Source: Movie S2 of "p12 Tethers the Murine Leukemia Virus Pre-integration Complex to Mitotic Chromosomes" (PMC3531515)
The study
The authors label the MLV pre-integration complex (PIC, which carries the viral DNA) by fusing GFP to the viral protein p12, then film it in live infected cells to ask what p12 does.

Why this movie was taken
It compares PICs in interphase and mitotic cells. Green dots are GFP-p12-labelled PICs. Red is RFP-lamin A (nuclear envelope label; A, B) or RFP-histone H2A (chromosomes; C-G). Parts play one after another, with title cards. Cells are human U2OS expressing the MLV receptor (U/R), except E, mouse NIH3T3. A, mitotic, and B, interphase: both treated with 2ME2, a drug that arrests cells at metaphase. C, mitotic, D, interphase, and E: unsynchronized. F: mitotic, nocodazole-arrested. G: unsynchronized, virus with the D184A mutation, which disrupts integrase activity. A-F use wild-type virus. Spinning disk confocal, 12 h after infection for A and B; 1, 1.2, 0.5, 0.4, 1.3, 0.9 and 1.1 frames per second for A-G. Scale bar 10 µm. Signals fade from bleaching.

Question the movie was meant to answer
Where are the PICs and how do they move in interphase and mitotic cells, and does this depend on drug treatment, cell type or integrase activity?

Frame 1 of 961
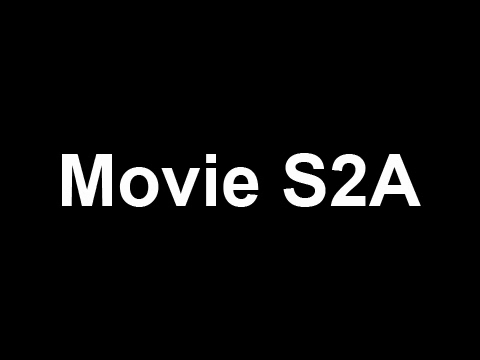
An MLV pre-integration complex carries newly reverse-transcribed viral DNA together with integrase, capsid and p12, and it must reach host chromatin before that DNA can be inserted. Earlier work shows that MLV, unlike HIV-1, infects dividing cells almost exclusively, presumably because its large complex cannot pass through nuclear pores and depends on the nuclear envelope breaking down in mitosis. In interphase, the lamina-lined envelope should therefore keep PICs in the cytoplasm, where they could be carried along microtubules or diffuse. Once the envelope disassembles, they could meet condensed chromosomes directly, and a PIC that attached to them would lose its independent motion and could be retained in a daughter nucleus. GFP-p12 lets the authors test this by following position and mobility together, although a GFP dot reports p12 and does not by itself prove that viral DNA is present.

No cell is visible yet, since this frame is only the title card for part A. That part shows U/R cells held in mitosis by 2ME2, a drug that perturbs microtubules, 12 h after infection. Their RFP-lamin A should be dispersed rather than forming a rim; with chromosomes unlabelled in this part, their position will have to be inferred.

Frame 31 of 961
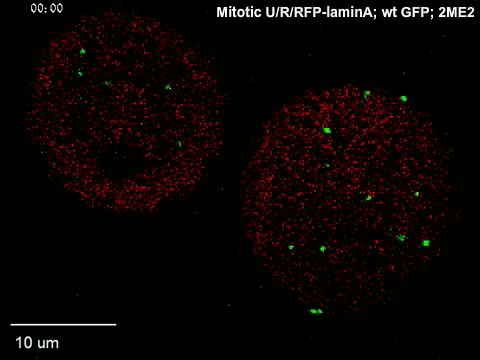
Both U/R cells are in mitosis with their nuclear envelopes taken apart. RFP-lamin A forms no rim and is spread through two rounded cells about 18-20 µm across. Mitotic phosphorylation is known to depolymerize the lamina, so the barrier that should exclude PICs in interphase is gone.

About five distinct GFP-p12 dots lie within one cell and about ten in or at the edge of the other, scattered rather than gathered at one site. Several sit well inside, where they could be on chromosomes. Those at the cell margin are more likely cytoplasmic, endosomal or still outside the cell, since GFP-p12 also marks particles that have not uncoated.

Lamin is patchy in the first cell, and its dimmer zones may be condensed chromosomes excluding soluble lamin. The sharply empty round area could equally be a vacuole. The clock reads zero, so mobility, the better test of tethering, cannot be judged yet.

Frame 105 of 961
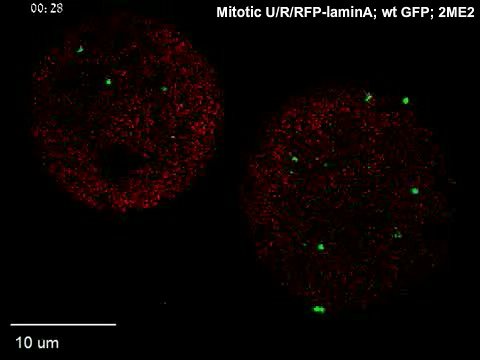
Most PICs in both mitotic cells are nearly stationary, as expected if they are held by something large, plausibly condensed chromosomes. Over 28 seconds, the dots that can be followed throughout shift by only about half a micrometre or less and jitter around fixed positions, with no directed runs. The exception lies near the second cell's margin, where one dot moves nearly 1 µm and is lost within about 12 seconds. Several others fade, and one in each cell brightens again almost where it began. Small movements in depth through the thin confocal section, plus bleaching, explain this better than assembly or loss of complexes.

Two or three dots in the first cell lie in or beside lamin-poor zones, which fits chromosome attachment, but without a chromatin label that is a guess. Low mobility alone does not prove it: several dots at the second cell's edge are just as still, and 2ME2 may have removed the microtubules needed for transport. Interphase cells under the same drug are the necessary control. RFP-lamin A stays dispersed without a rim, so the cells remain arrested.

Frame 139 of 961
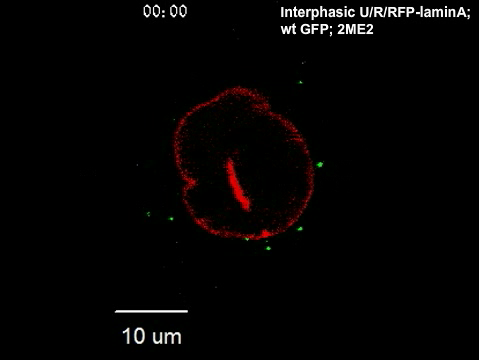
In this interphase U/R cell the nuclear envelope is intact and the PICs are shut out of the nucleus. This is a different cell, not a later stage of the mitotic pair. RFP-lamin A forms a continuous rim around a nucleus about 20 µm across, and all seven or eight clear GFP-p12 dots lie outside it. One touches the rim and several lie within 1-2 µm, so PICs have reached the envelope without visibly crossing it, as expected if the complex is too large for nuclear pores.

The bright lamin bar inside the nucleus, about 7 µm long, is probably a deep fold of the envelope seen edge-on, and the notches in the rim look like shallower infoldings. Lamin overexpression or 2ME2 could promote such folding, though untreated nuclei fold too.

The clock is at zero, so whether these cytoplasmic PICs move more than the mitotic ones under the same drug cannot be judged yet.

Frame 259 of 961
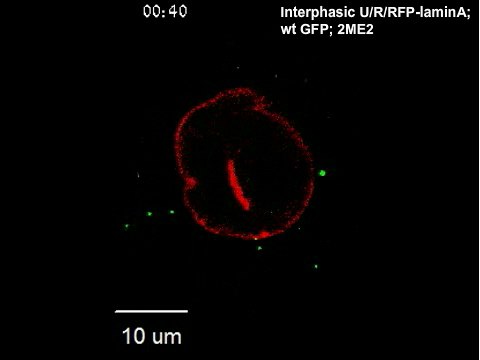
PICs in this interphase cell are more mobile than those in the mitotic pair under the same drug, and none is shown to cross the envelope in 40 seconds. After about 11 seconds, a dot lies within 0.5 µm of an earlier position in only about a fifth of cases, against more than half in the mitotic pair. A dot beside the envelope and another just below the nucleus each end about 1.2 µm from where they began, while many others come and go between views, probably as they leave the thin optical section. Mobility is uneven: on the opposite side one dot stays within about 0.7 µm while its neighbour ends about 1 µm away.

This weakens the idea that 2ME2 alone stills PICs, and supports a mitosis-specific restraint such as chromosome binding, although cytoplasm and microtubules also differ in mitosis. Whether the motion is motor-driven or diffusive is not settled by these paths.

The lamin rim and inner fold stay in place, so nuclear drift does not explain the movement. At about 22 seconds a single bright dot appears roughly 1 µm inside the rim and is gone in the next view. It has no track leading in or out, so a particle just above or below the nucleus, or in an infolding of the envelope, is likelier than entry. Another PIC overlaps the rim late on, consistent with contact. The bright dot beside the envelope enlarges after another appears nearby, so the two may have met, but focus could explain it.

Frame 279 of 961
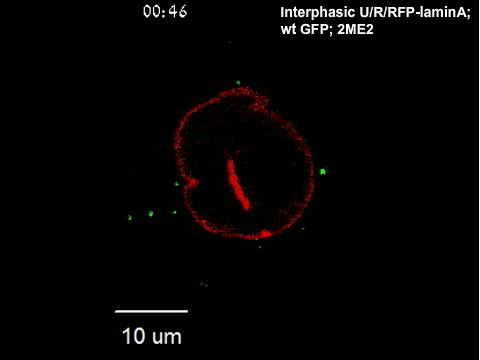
The interphase PICs stay cytoplasmic, and this cell seems to hold two populations: some nearly anchored, others moving freely. Over 6 seconds two neighbouring PICs on the indented side of the nucleus, and the bright one next to the opposite envelope, shift by less than half a micrometre. Meanwhile others appear and vanish within a second or a few. One beyond the envelope holds its place for about two seconds, moves roughly 1 µm as it dims, then is gone, which fits motion out of the thin section better than bleaching.

The still PICs are probably held by cytoskeleton or membranes, or are particles trapped in endosomes. So low mobility is not unique to mitosis, and the mitotic contrast is one of proportion.

A PIC appears just outside the lamin notch in the last view, and the PIC overlapping the rim fades without a matching dot emerging inside. Contact with the envelope is therefore not leading to visible entry, as expected while the lamina-lined barrier stays closed.

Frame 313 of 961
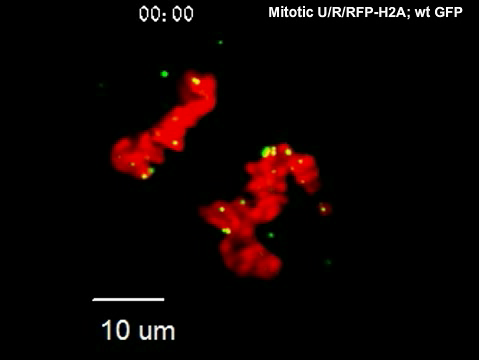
PICs in these untreated mitotic cells are concentrated on condensed chromosomes, the association that the lamin-labelled cells could only suggest. RFP-H2A now marks the chromatin directly, and roughly 18-20 GFP-p12 dots overlap or touch its two masses, while only about five lie clear of it. The chromosomes fill a small part of a rounded mitotic cell, so random scatter would probably leave far more PICs outside. Many sit along chromosome edges, including a tight cluster, which suggests binding at the accessible surface. One dot coincides with a small piece of chromatin apart from the main mass, perhaps an unaligned chromosome.

These cells received no 2ME2, so the association does not need the drug. The two masses could be neighbouring cells before anaphase or separating sister sets; their different, irregular shapes make two cells seem likelier. Overlap in one optical section does not prove attachment, and with the clock at zero, shared movement with the chromosomes remains untested.

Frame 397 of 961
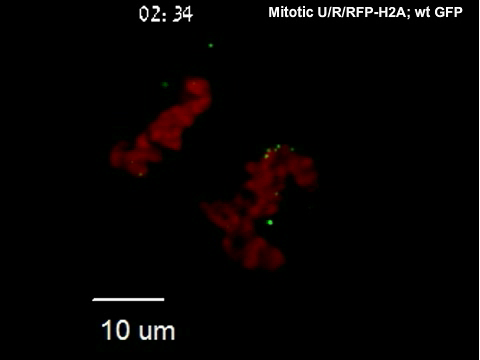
PICs stay bound to the mitotic chromosomes for at least two and a half minutes, which supports real attachment over chance overlap. The PIC at the lower end of one mass ends about 0.6 µm from where it began, still on the same chromatin edge, and the group along the top of the other mass never leaves it, though it resolves into separate dots. PICs clear of the chromatin wander more: the one in the bay of the second mass ends nearly 2 µm away. The PIC on the small separate chromatin piece stays with it for nearly two minutes, until both fade. A second dot that appears about 1.2 µm beside that piece at about 1 min 38 s is not a release, because the first is still on the chromatin.

Chromosome-bound dots and RFP-H2A dim gradually, as bleaching predicts, so lost dots need not mean released PICs. The bay PIC brightens instead, probably by moving into focus.

The two masses do not separate, as sister sets in anaphase would, favouring two pre-anaphase cells. With no 2ME2 here, drug-induced loss of microtubules cannot explain this low mobility.

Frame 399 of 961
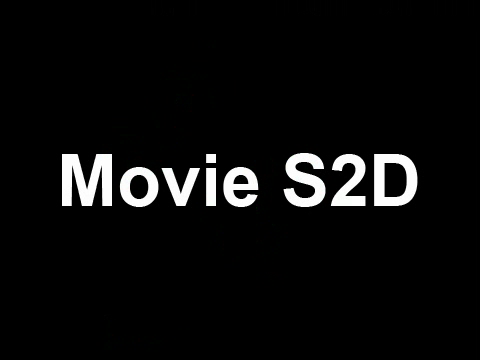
No cell is in view: part C has ended and this card introduces part D, so the PICs show nothing new. The last mitotic view, at 2 min 34 s, still had PICs on condensed chromosomes before any anaphase, so this movie has not yet shown whether bound PICs travel with separating chromosomes into daughter nuclei.

Part D is the matching interphase control, unsynchronized U/R cells without 2ME2. If the nuclear envelope is what keeps PICs from chromatin, they should lie outside the RFP-H2A-filled nucleus and wander more than the chromosome-bound ones did. Because the envelope is unlabelled here, the chromatin edge must stand in for it, and a PIC just above or below the nucleus could seem to overlap it. With microtubules undisturbed by drug, motor-driven runs are possible, but one image about every 2.5 seconds will blur the distinction between short runs and diffusion.

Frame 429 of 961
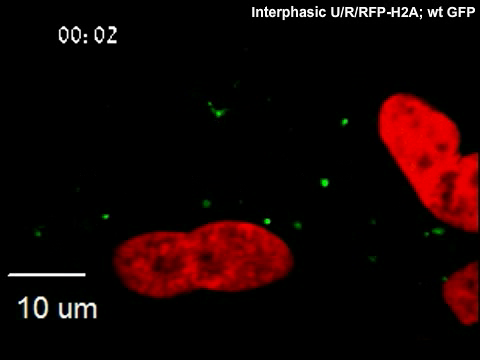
PICs in these untreated interphase cells stay in the cytoplasm while chromatin is enclosed in nuclei, the reverse of the mitotic cells in part C. RFP-H2A fills smooth-edged nuclei with dark gaps that are probably nucleoli, and none of the roughly 14 GFP-p12 dots lies within them. One PIC sits within about 1 µm of the two-lobed nucleus and another touches the edge of a neighbouring one, so nearness to the nucleus is not enough to reach chromatin. Exclusion therefore does not need 2ME2, and an intact envelope, unlabelled here, is the likeliest barrier.

The two-lobed chromatin, about 23 µm long, could be two touching nuclei, perhaps from a recent division, or one constricted nucleus. The V-shaped and elongated GFP signals could be several unresolved PICs, particles in endosomes, or complexes moving during exposure. At two seconds on the clock, mobility cannot yet be judged.

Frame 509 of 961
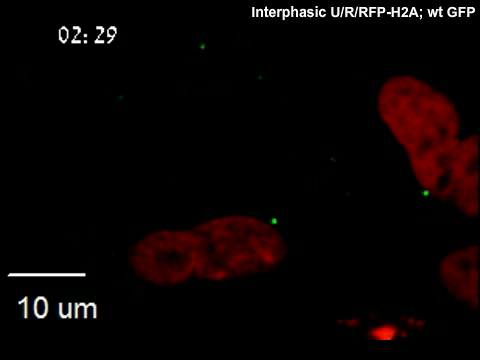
Cytoplasmic PICs keep moving through these untreated interphase cells without visibly entering a nucleus, whereas the chromosome-bound PICs in part C held their places for a similar two and a half minutes. The movement is fast for this frame rate: after only about four seconds, a dot lies within 0.5 µm of an earlier position in roughly a fifth of cases, against about nine-tenths for the chromosome-bound PICs. Paths therefore cannot be linked well enough to separate motor-driven runs from diffusion. Visible PICs fall from about 14 to six, but the number rises again partway through, so movement out of the thin section contributes along with bleaching.

A PIC signal stays beside the two-lobed nucleus throughout, probably held by the envelope or nearby cytoskeleton. At about 13 seconds it abruptly enlarges and shifts by roughly 1.2 µm, so a second particle may have joined or replaced the first, although focus could contribute. Others touch the neighbouring nucleus, including one at the end, yet none appears clearly within its chromatin. Closeness and time are therefore not sufficient for entry.

The nuclei drift by about 1-2 µm and dim. A compact, very bright H2A mass with small fragments enters below them, possibly a mitotic or dying cell; no PIC is visible on it.

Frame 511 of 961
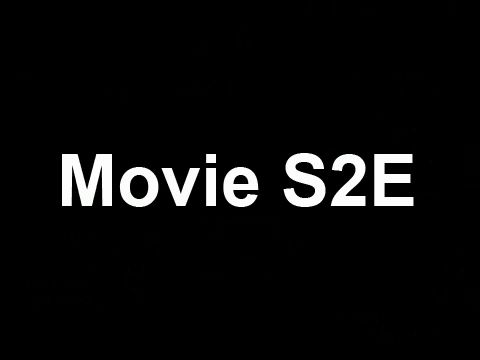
No cell is in view: part D has ended and this card introduces part E, so the PICs show nothing new. At the last interphase view, 2 min 29 s, two bright PICs lay against or beside nuclear edges and none lay within chromatin. That is only a short window, so it shows exclusion over minutes and not that these cells could never be infected.

Part E moves to unsynchronized mouse NIH3T3 cells. MLV is a mouse virus, and these cells carry its receptor naturally, so they test whether the mitotic association is peculiar to human U2OS cells with an added receptor. If PICs attach to a conserved chromatin component, they should also collect on mouse mitotic chromosomes and lose mobility. If the cells are in interphase, PICs should stay outside the nucleus. The background does not give the cell-cycle stage, so RFP-H2A must reveal it.

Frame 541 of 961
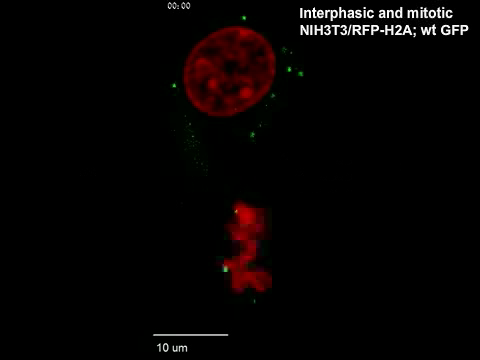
Side by side in one field, an interphase and a mitotic NIH3T3 cell sort PICs as the human cells did, so chromosome association is probably not peculiar to U2OS. In the interphase cell, RFP-H2A fills an oval nucleus about 12 µm across, with bright clumps typical of mouse chromocentres (clustered pericentromeric heterochromatin) and a rim of peripheral chromatin. All seven or so clear GFP-p12 dots lie outside it, several within 1-2 µm, as expected if an intact envelope excludes them.

In the neighbouring mitotic cell, the chromosomes form an elongated mass about 12 µm long, perhaps a metaphase plate seen edge-on, though image compression makes its outline unreliable. Two PICs sit on its edge and a faint third lies about 1 µm beyond. Three dots are too few to establish enrichment.

The fine, dim speckle in the interphase cytoplasm could be weaker p12 signal or autofluorescence. The clock is at zero, so tethering must be judged from coming motion.

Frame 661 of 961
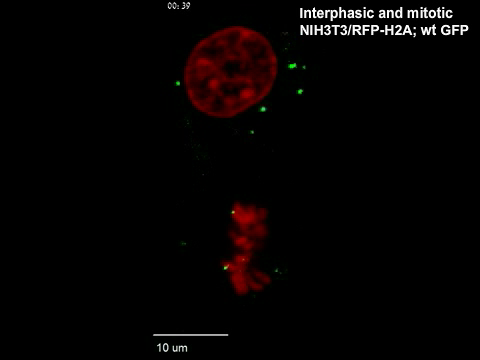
The two PICs on the mitotic NIH3T3 chromosomes stay attached for 39 seconds, each ending within about 0.4 µm of its start, so stable tethering extends to mouse cells. A third, fainter PIC becomes visible on chromatin near the lower one by 12 seconds and comes and goes at nearly the same place, probably by moving slightly in depth. The chromosome mass also holds still, with individual arms now resolved and no anaphase separation, so shared movement remains untested. Faint dots 3-6 µm from the chromosomes show that not every p12 particle is bound.

In the interphase cell, PICs remain outside the nucleus. The group beside it rearranges repeatedly, and a PIC at the envelope disappears, then one reappears about 2 µm along the edge; whether they are the same is unknown. The PIC below the nucleus shifts by less than half a micrometre, so some cytoplasmic complexes are also restrained. Envelope contact again brings no visible entry.

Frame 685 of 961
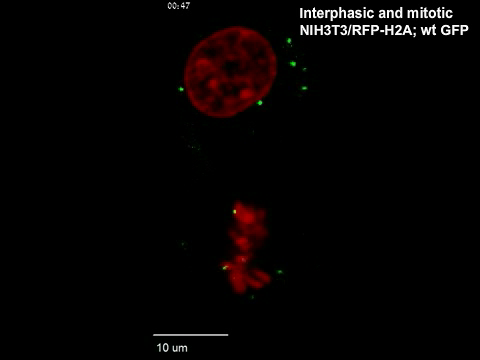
Two interphase PICs close in on the nucleus over eight seconds, and neither gets in. The one beneath the nucleus moves about 1 µm, slowly at first and then faster, and stops against the envelope for the last second or two. The one on the opposite side slides about 0.9 µm along and slightly toward its edge. They move in roughly opposite directions while the chromocentres hold still, so cell drift or nuclear rotation does not explain it. Their average of about 0.1 µm per second is well below typical dynein speeds, so diffusion, slow cytoskeletal flow or intermittent transport are all possible. The arrest at the rim fits a closed barrier.

The faint PIC farther below fades in place, probably by bleaching or defocus. Others in the group beside the nucleus come and go.

On the mitotic chromosomes, the two edge PICs shift by only about 0.2 µm, extending the tethering to 47 seconds. A faint dot less than 1 µm beyond the chromatin also stays nearly put, so proximity and low mobility alone do not prove binding.

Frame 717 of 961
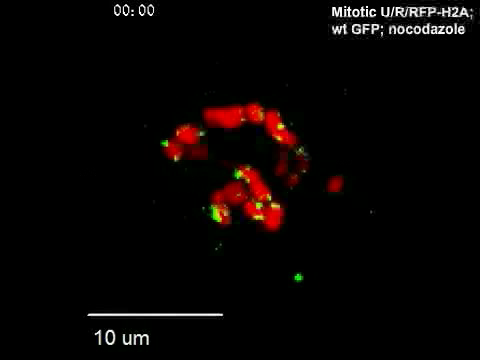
PICs sit on chromosomes even in this mitotic U/R cell held by nocodazole, so the association probably needs no intact spindle. This is a new cell, not a later stage of the mouse pair. Nocodazole is known to depolymerize microtubules, which keeps the spindle checkpoint on. The RFP-H2A chromosomes fit that, forming an open, curved array about 11 µm across, not a plate, with one small piece of chromatin lying about 2 µm away.

About a dozen GFP-p12 dots or clusters overlap or touch the chromosomes, many along their edges, while only one bright dot lies clear of them, about 4 µm away; blocky compression makes the count approximate. Attachment to chromatin itself therefore seems likelier than capture on spindle fibres. When the drug was added is not stated, so microtubules could still have helped PICs arrive earlier.

The clock reads zero, so stable tethering under nocodazole remains to be tested.

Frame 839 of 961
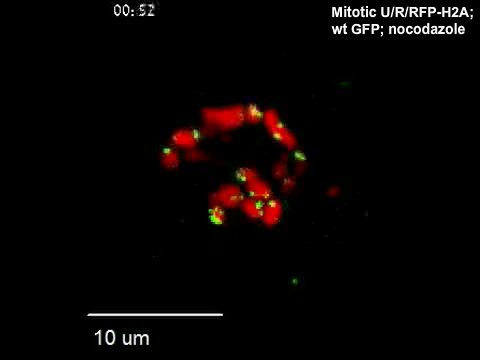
The PICs stay on the nocodazole-treated chromosomes for 52 seconds, so tethering probably does not require an intact spindle. Most that can be followed, including the pair along the outer arm and the cluster on the lower chromosome tip, end within about 0.4 µm of their starts. At one end of the array, a PIC and the chromosome under it shift together by roughly 0.6 µm. This is the first modest sign of shared movement, though drift of the surrounding cytoplasm could carry both.

A second PIC on that same chromosome fades while its neighbour remains; bleaching, defocus or release could each explain this. The PIC on the small top chromosome brightens late, probably from a change in focus. A diffuse p12 signal lies less than about 1 µm beyond the lower chromosomes, clearest from about 5 to 20 seconds before it dims, so some p12 close to chromatin may be unbound or just out of focus.

Low mobility is again not unique to bound PICs: the dot clear of the chromatin shifts only about 0.4 µm, dimming and partly recovering. Without microtubules, motor transport should be scarce, making continued chromatin overlap the stronger evidence. The chromosomes neither align nor separate, consistent with arrest.

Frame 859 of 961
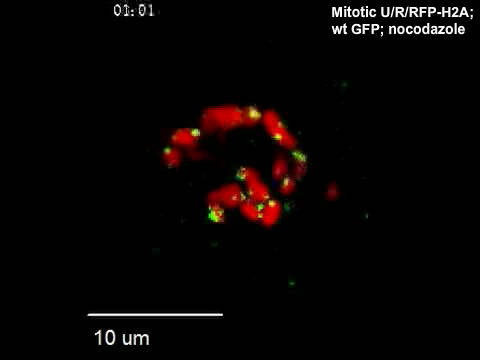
The PICs remain tethered to the nocodazole-treated chromosomes through 61 seconds, and nearly all of those that can be followed shift by no more than about 0.2 µm over these nine seconds. The chromosomes still neither align nor separate, as expected while the checkpoint holds the cell in mitosis.

The most informative site is a small chromosome on the inner side of the outer arm. Its RFP-H2A brightens over the first few seconds and its PIC becomes clearer with it, probably because both move into the optical section together. That would be shared movement in depth, adding modestly to the sideways example seen earlier, although drift of the surrounding cytoplasm could again carry both.

The faint, diffuse p12 signal beyond the lower chromosomes strengthens again over these seconds, at almost the same place where it was clear during the first 20 seconds. A particle that stays near the chromosomes and moves in and out of focus explains this better than a PIC newly released from chromatin or one just arriving, and no nearby bound PIC clearly vanishes. The distant unbound dot dims and shifts only about 0.3 µm.

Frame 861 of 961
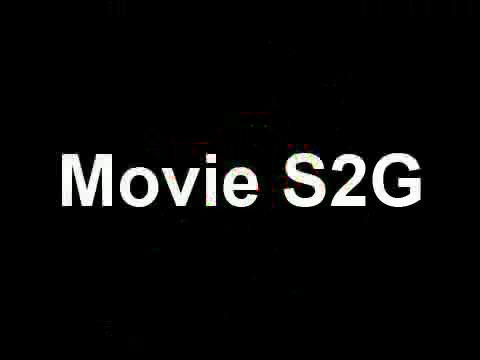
No cell is in view: part F has ended and this card introduces part G, so the PICs show nothing new. At the last nocodazole view, 1 min 1 s, about a dozen PIC dots or clusters were still on the unaligned chromosomes, and no release had been shown.

Part G asks whether this tethering is really integration. A PIC whose DNA had been joined to the host genome would also stay fixed on chromatin. The D184A mutation alters one of the three acidic residues known to hold the catalytic metal ions in MLV integrase, so joining should be blocked. If mutant PICs still sit on mitotic chromosomes and keep still, attachment must precede or be independent of catalysis, leaving p12 as a candidate tether. It would not exclude integrase as a physical link, since a catalytically dead protein can still bind DNA or chromatin proteins. These cells are unsynchronized, so RFP-H2A must reveal their stage.

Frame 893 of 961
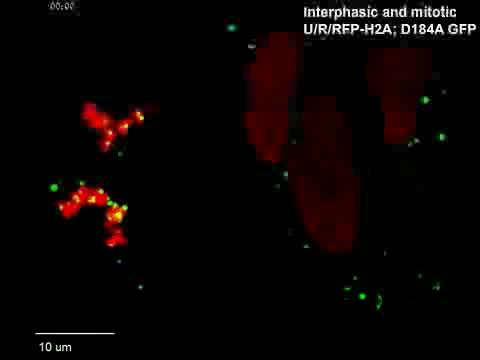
PICs made with catalytically dead integrase still collect on mitotic chromosomes, so this association does not need viral DNA to be joined to the host genome. RFP-H2A is bright on two condensed masses, each roughly 8-9 µm across, and about 15 D184A GFP-p12 dots overlap or touch them, many along the edges, while about four lie clear. That resembles wild-type PICs in part C and favours a tether acting before or independently of catalysis. p12 is a candidate, though mutant integrase could still bind chromatin.

The masses may be separating sister sets or unaligned chromosomes in one or two cells; their unequal, irregular shapes do not settle this. If they are sister sets, PICs occupy both.

Three interphase nuclei in the same field have dimmer, decondensed chromatin, and their PICs lie outside or at the edges, with none clearly inside. The mutation therefore does not visibly change exclusion, although compression blurs the nuclear borders. With the clock at zero, mutant PIC mobility is untested.

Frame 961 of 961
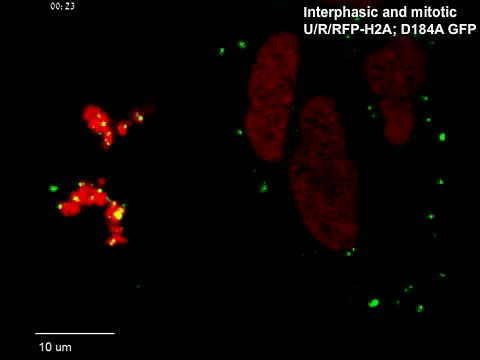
The integrase-mutant PICs stay tethered to the mitotic chromosomes for 23 seconds, so stable attachment, like the initial association, does not need catalysis. The pair near the tip of the upper mass's thin arm, the one midway along it and the bright cluster on the lower mass all end within about 0.4 µm of their starts. One dot appears less than 1 µm from the upper chromatin at about 15 seconds, then dims and is gone, probably a passing or out-of-focus PIC and not shown to be a release.

In the interphase cells, most PICs take up new positions between views, while two beside the constricted nucleus stay within about 0.2 µm for the whole 23 seconds. After about 11 seconds, only about a fifth of interphase dots have one within 0.5 µm of the same place, against nearly nine in ten on the chromosomes. None lies clearly inside the nuclei, whose borders are now sharp.

The mitotic masses do not separate, though 23 seconds is too short to exclude slow anaphase. Two unbound dots near them also barely move, so persistent chromatin overlap remains the stronger evidence. Across the parts, wild-type and mutant PICs fit a tether that forms once the envelope opens; p12's role and delivery into daughter nuclei remain untested here.

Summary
MLV PICs have to reach host chromatin, and this movie fits a gate set by the nuclear envelope followed by tethering to condensed chromosomes. In mitotic cells under 2ME2 (A, 0-28 s), RFP-lamin A is dispersed and most PICs barely move, though chromosomes are unlabelled. In an interphase cell under the same drug (B, 0-46 s), an intact lamina surrounds the nucleus and PICs stay outside, apart from one dot seen within its outline in a single view; many wander while a few stay put. RFP-H2A then shows PICs concentrated on mitotic chromosomes for 2 min 34 s without drug (C), while interphase PICs remain outside nuclei through 2 min 29 s (D). Mouse cells show both behaviours side by side for 47 s (E), although only two or three PICs lie on the mitotic chromosomes. PICs persist on unaligned chromosomes in nocodazole for 61 s (F), and integrase-mutant PICs do so for 23 s (G). Tethering therefore probably requires neither an intact spindle nor integrase catalysis. Envelope breakdown, anaphase and delivery into daughter nuclei are not filmed in this movie.

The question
The movie answers this clearly for location and fairly well for movement. PICs lie outside interphase nuclei (frames 139-279, 429-509) and on mitotic chromosomes (313-397). About 11 s later, a dot lies within 0.5 µm of the same place in 84-89% of cases on chromosomes (C, E, F, G; crowding inflates F), against 15-22% in interphase human cells (B, D, G). Mitotic dots clear of chromatin are intermediate (49-68%), and so are all dots in A (57%). Focus and bleaching affect these figures, so they compare persistence, not speed. The location pattern holds with 2ME2 (31-279; chromosomes are inferred here, but a companion movie of 2ME2-arrested cells shows over 90% of dots on labelled chromosomes), nocodazole (717-859), mouse cells (541-685, few dots) and D184A (893-961). Cell type may affect interphase mobility, since persistence in the mouse cell is 58%, but this is one cell. No p12 mutant appears here. In a companion movie, mutant PM14 dots lie mostly clear of mitotic chromosomes, and later work found that p12 binds nucleosomes (PMC6021111), so p12 is the likeliest tether.

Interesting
1. Many PICs sit along chromosome edges, sometimes in clusters (frames 313, 717, 961). They may bind exposed surface chromatin or a surface protein. I am moderately sure of the pattern, but single sections and compression could create it. Three-dimensional super-resolution imaging with centromere and surface markers, compared with randomized positions, would test it.

2. Some interphase PICs stay nearly still, including next to the envelope, while others roam (frames 279, 509, 961). They may be held by cytoskeleton or membranes. Trapping in endosomes is possible but less likely this late, since by 24 h nearly all GFP-p12 dots in U2OS cells had separated from labelled membrane (PMC4650138). I am sure of the uneven mobility and unsure of the cause. Endosome, capsid and viral-DNA labels, with fast tracking under cytoskeletal drugs, would separate these.

3. One mouse-cell PIC moves about 1 µm to the nuclear edge and stops (frames 661-685). It may dock at pores or simply meet a barrier. With a single event, confidence is low. Measuring contact times with a labelled pore protein, with and without dynein inhibition, would help.

